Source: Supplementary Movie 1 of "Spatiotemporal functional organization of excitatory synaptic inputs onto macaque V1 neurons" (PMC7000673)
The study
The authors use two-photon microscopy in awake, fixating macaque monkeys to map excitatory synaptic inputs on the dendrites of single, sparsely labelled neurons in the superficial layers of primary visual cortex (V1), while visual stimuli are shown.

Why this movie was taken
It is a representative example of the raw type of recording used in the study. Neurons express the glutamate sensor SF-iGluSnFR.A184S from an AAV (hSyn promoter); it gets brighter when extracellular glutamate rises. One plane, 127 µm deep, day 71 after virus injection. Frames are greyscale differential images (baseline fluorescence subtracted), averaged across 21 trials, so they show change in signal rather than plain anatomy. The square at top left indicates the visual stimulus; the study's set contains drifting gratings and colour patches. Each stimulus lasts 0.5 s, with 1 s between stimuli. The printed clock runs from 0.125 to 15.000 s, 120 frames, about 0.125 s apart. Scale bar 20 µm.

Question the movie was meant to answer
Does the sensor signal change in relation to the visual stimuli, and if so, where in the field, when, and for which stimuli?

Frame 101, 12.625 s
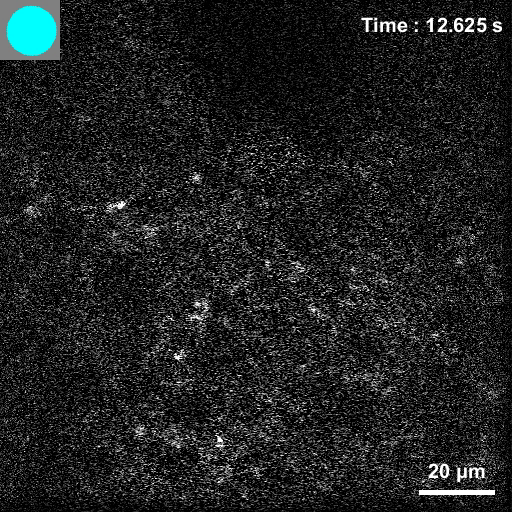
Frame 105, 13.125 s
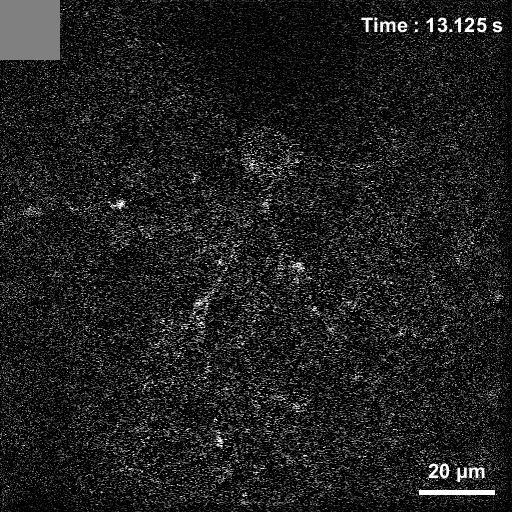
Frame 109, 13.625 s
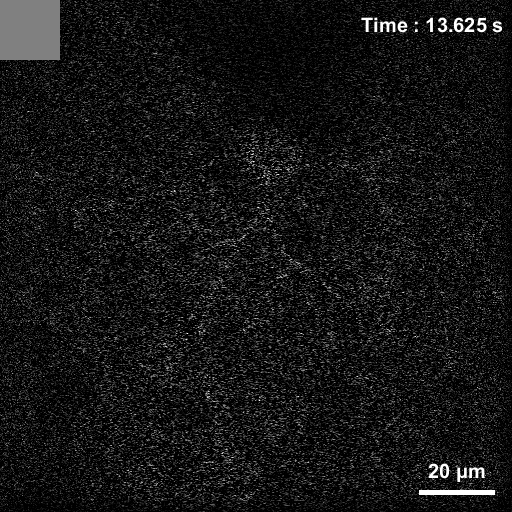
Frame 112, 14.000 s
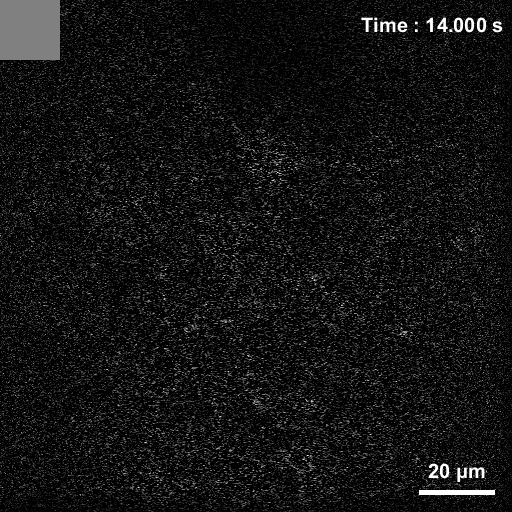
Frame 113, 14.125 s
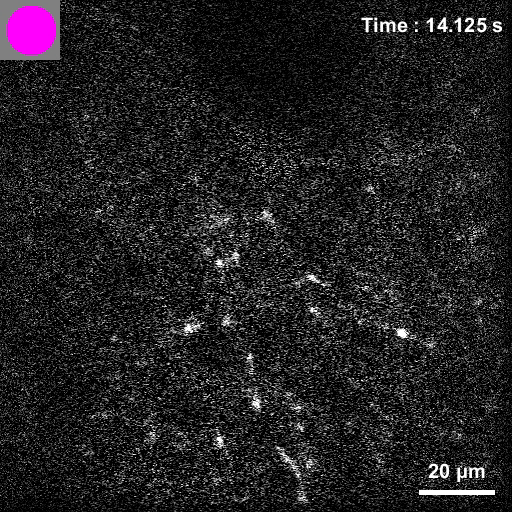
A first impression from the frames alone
A deep site shared by cyan and magenta but absent under red: possible S-cone-linked input. Seen: a spot about 2-4 µm long is bright under cyan (frames 101-105) and at the same place under magenta (frames 113-116, stronger late), while it is not evident under red (frames 77-79) or at yellow onset (frame 89). It outlasts the widespread signal after both patches. The notes group magenta with red, so a cyan-magenta site is not explained by that grouping. Inference: on an RGB display cyan and magenta share the blue primary, which fits S-cone input. A weaker yellow bead nearby on the same dendrite late in the patch (frames 92-93), and a horizontal-grating signal close by, argue against a strictly S-cone-only site.

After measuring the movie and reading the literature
A blue-preferring input active after red ends
One tiny spot on a monkey visual-cortex neuron receives glutamate under cyan, magenta and, more weakly, yellow light, and again just after red light is switched off; the paper's own map marks it as preferring blue.

What cannot be settled comes first. Neither S-cone drive nor opponency can be proved here: the movie is trial-averaged, has no blue, green or cone-isolating patch, and shows one neuron.

The movie records glutamate arriving on the dendrites of a V1 neuron. The first reader noted a small spot that lights up under cyan and magenta but not red, and suggested S-cone input. The spot is real: both colours drive the same point to about 0.1 µm, 16 and 20 robust SDs above random positions. Only 2 of 106 bright sites have this profile.

Two parts of the description are wrong. Yellow drives the spot from its first frame, at the same position. And although the spot is nearly silent during red, it jumps in the first frame after red is removed (33 to 99) and stays up for about half a second, while the field average falls. This is the largest red-offset jump of the 106 sites, and the partner site has the second largest. It survives changes of disk size and background subtraction. Both cyan-magenta sites show it, against 0 of 10 cyan-only sites. This comparison was post hoc, on two sites.

The source paper already holds the colour answer. It tested a pure blue patch, and Fig. 2d, scaled onto the movie, places a blue-preferring ROI on this spot and on its partner; cyan and purple ROIs also match. Fig. 2e shows the spot colour-dominated. What I did not find in text, main figures or the supplements read is the response after red, since tuning was computed during the stimulus.

The best explanation is a blue-preferring, colour-opponent input; return from red to grey restores blue and green light, so a rebound is expected. This is inference. It fits blue (+S) V1 cells being suppressed by red and green (PMC8055908) and rebounds of primate ganglion cells (PMC3381099). 

Several results count against a clean story. Sustained yellow excitation is the wrong sign for a pure S-ON channel. There are weak grating responses. The partner is partly ON to red. The paper's third blue ROI ignores magenta and responds late after red. A few other sites also have a post-red signal. The mirror rule fails: only 2 of 18 red-magenta sites respond after cyan ends. Mixing in V1 (PMC9596481) or unresolved neighbouring synapses could account for the impurity. Movie 2 has no cyan-magenta site and no red, so it does not replicate or test the effect.

Overall: a site already mapped as blue, with an unreported but unsurprising response after red. Single-trial analysis of the post-stimulus window with cone-isolating patches would decide it.

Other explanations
1) Two or more unresolved synapses (blue-preferring plus yellow, luminance or OFF), about 0.35, compatible with the main reading. For: yellow and grating responses; neighbouring yellow-preferring site 6 µm away; the authors stress that adjacent inputs differ. Against: red-offset, yellow, cyan and magenta centroids lie within about 1 px, 0.3 µm. 
2) L-minus/M-plus (red-OFF) input without S cones, about 0.25. For: cyan ON, red offset. Against: magenta has full red and no green yet drives it strongly. 
3) General transient or luminance-decrement input, about 0.15. For: saturated colours differ in luminance; it responds to three of four colours, after two offsets, and weakly to gratings. Against: sustained responses to cyan and magenta; little ON response to red. Black and white patches are not in this movie. 
4) Motion, display or splice artefact, under 0.03. Against: fixed centroid; local rise while the field mean falls 35.0 to 29.5. 
5) Icon timing error, under 0.05. Against: a red-ON site (402,333) rises in frame 77 and decays from 81. 
6) Spillover from neighbouring neuropil: not excluded; the authors place an ROI on this dendrite.

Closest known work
PMC7000673 (source, opened): nearest. Same spot mapped as blue-preferring; post-red response not described. 
PMC8055908 (Chromatic micromaps, passages read): macaque V1 superficial cells form +S and -S clusters; the +S/-L-M class is suppressed by all red and green conditions. Same: blue-preferring V1 signals opposed by red. Differs: somatic calcium, cone-specific stimuli, no offset rebound in the passages read. 
PMC9596481 (cone-opponent domains, passages read): S and L/M signals mix in V1 and S-cone influence is relatively weak there, which could give an impure profile. Differs: somata and population maps. 
PMC3381099 (short abstract, opened): all three classes of primate retinal ganglion cells rebound when an adapting colour ends. Differs: retina, slow modulation. 
PMC10789876, PMC9251113 (openings only): blue bias and cone-opponent maps. 
Left as new: a post-red glutamate signal at two dendritic sites that the source maps as blue-preferring.

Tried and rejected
Unusually long persistence: rejected, ordinary decay. Misregistered cyan and magenta spots: rejected. Strictly S-cone site: rejected on the yellow response. 'Cyan-ON implies red-OFF': rejected, 0 of 10 cyan-only sites; the cross-site correlation is only rho 0.38 over 59 sites. General complementary-colour rebound: not supported, 2 of 18 red+magenta sites rebound after cyan; 0 of 106 sites met the OFF-without-ON rule for magenta, 4 for red, 2 for yellow and 4 for cyan, against 0-2 of 600 random positions. One of the four red-OFF sites, (256,468), is not a cyan or magenta site, and (151,232) prefers cyan without magenta, so the post-red signal is not exclusive to blue-mapped sites. Site (199,303), yellow- and cyan-preferring, also has a small post-red signal (frames 81-84: 30, 40, 25, 1). Ring-subtraction artefact: rejected for both sites. Movie 2 replication: none.

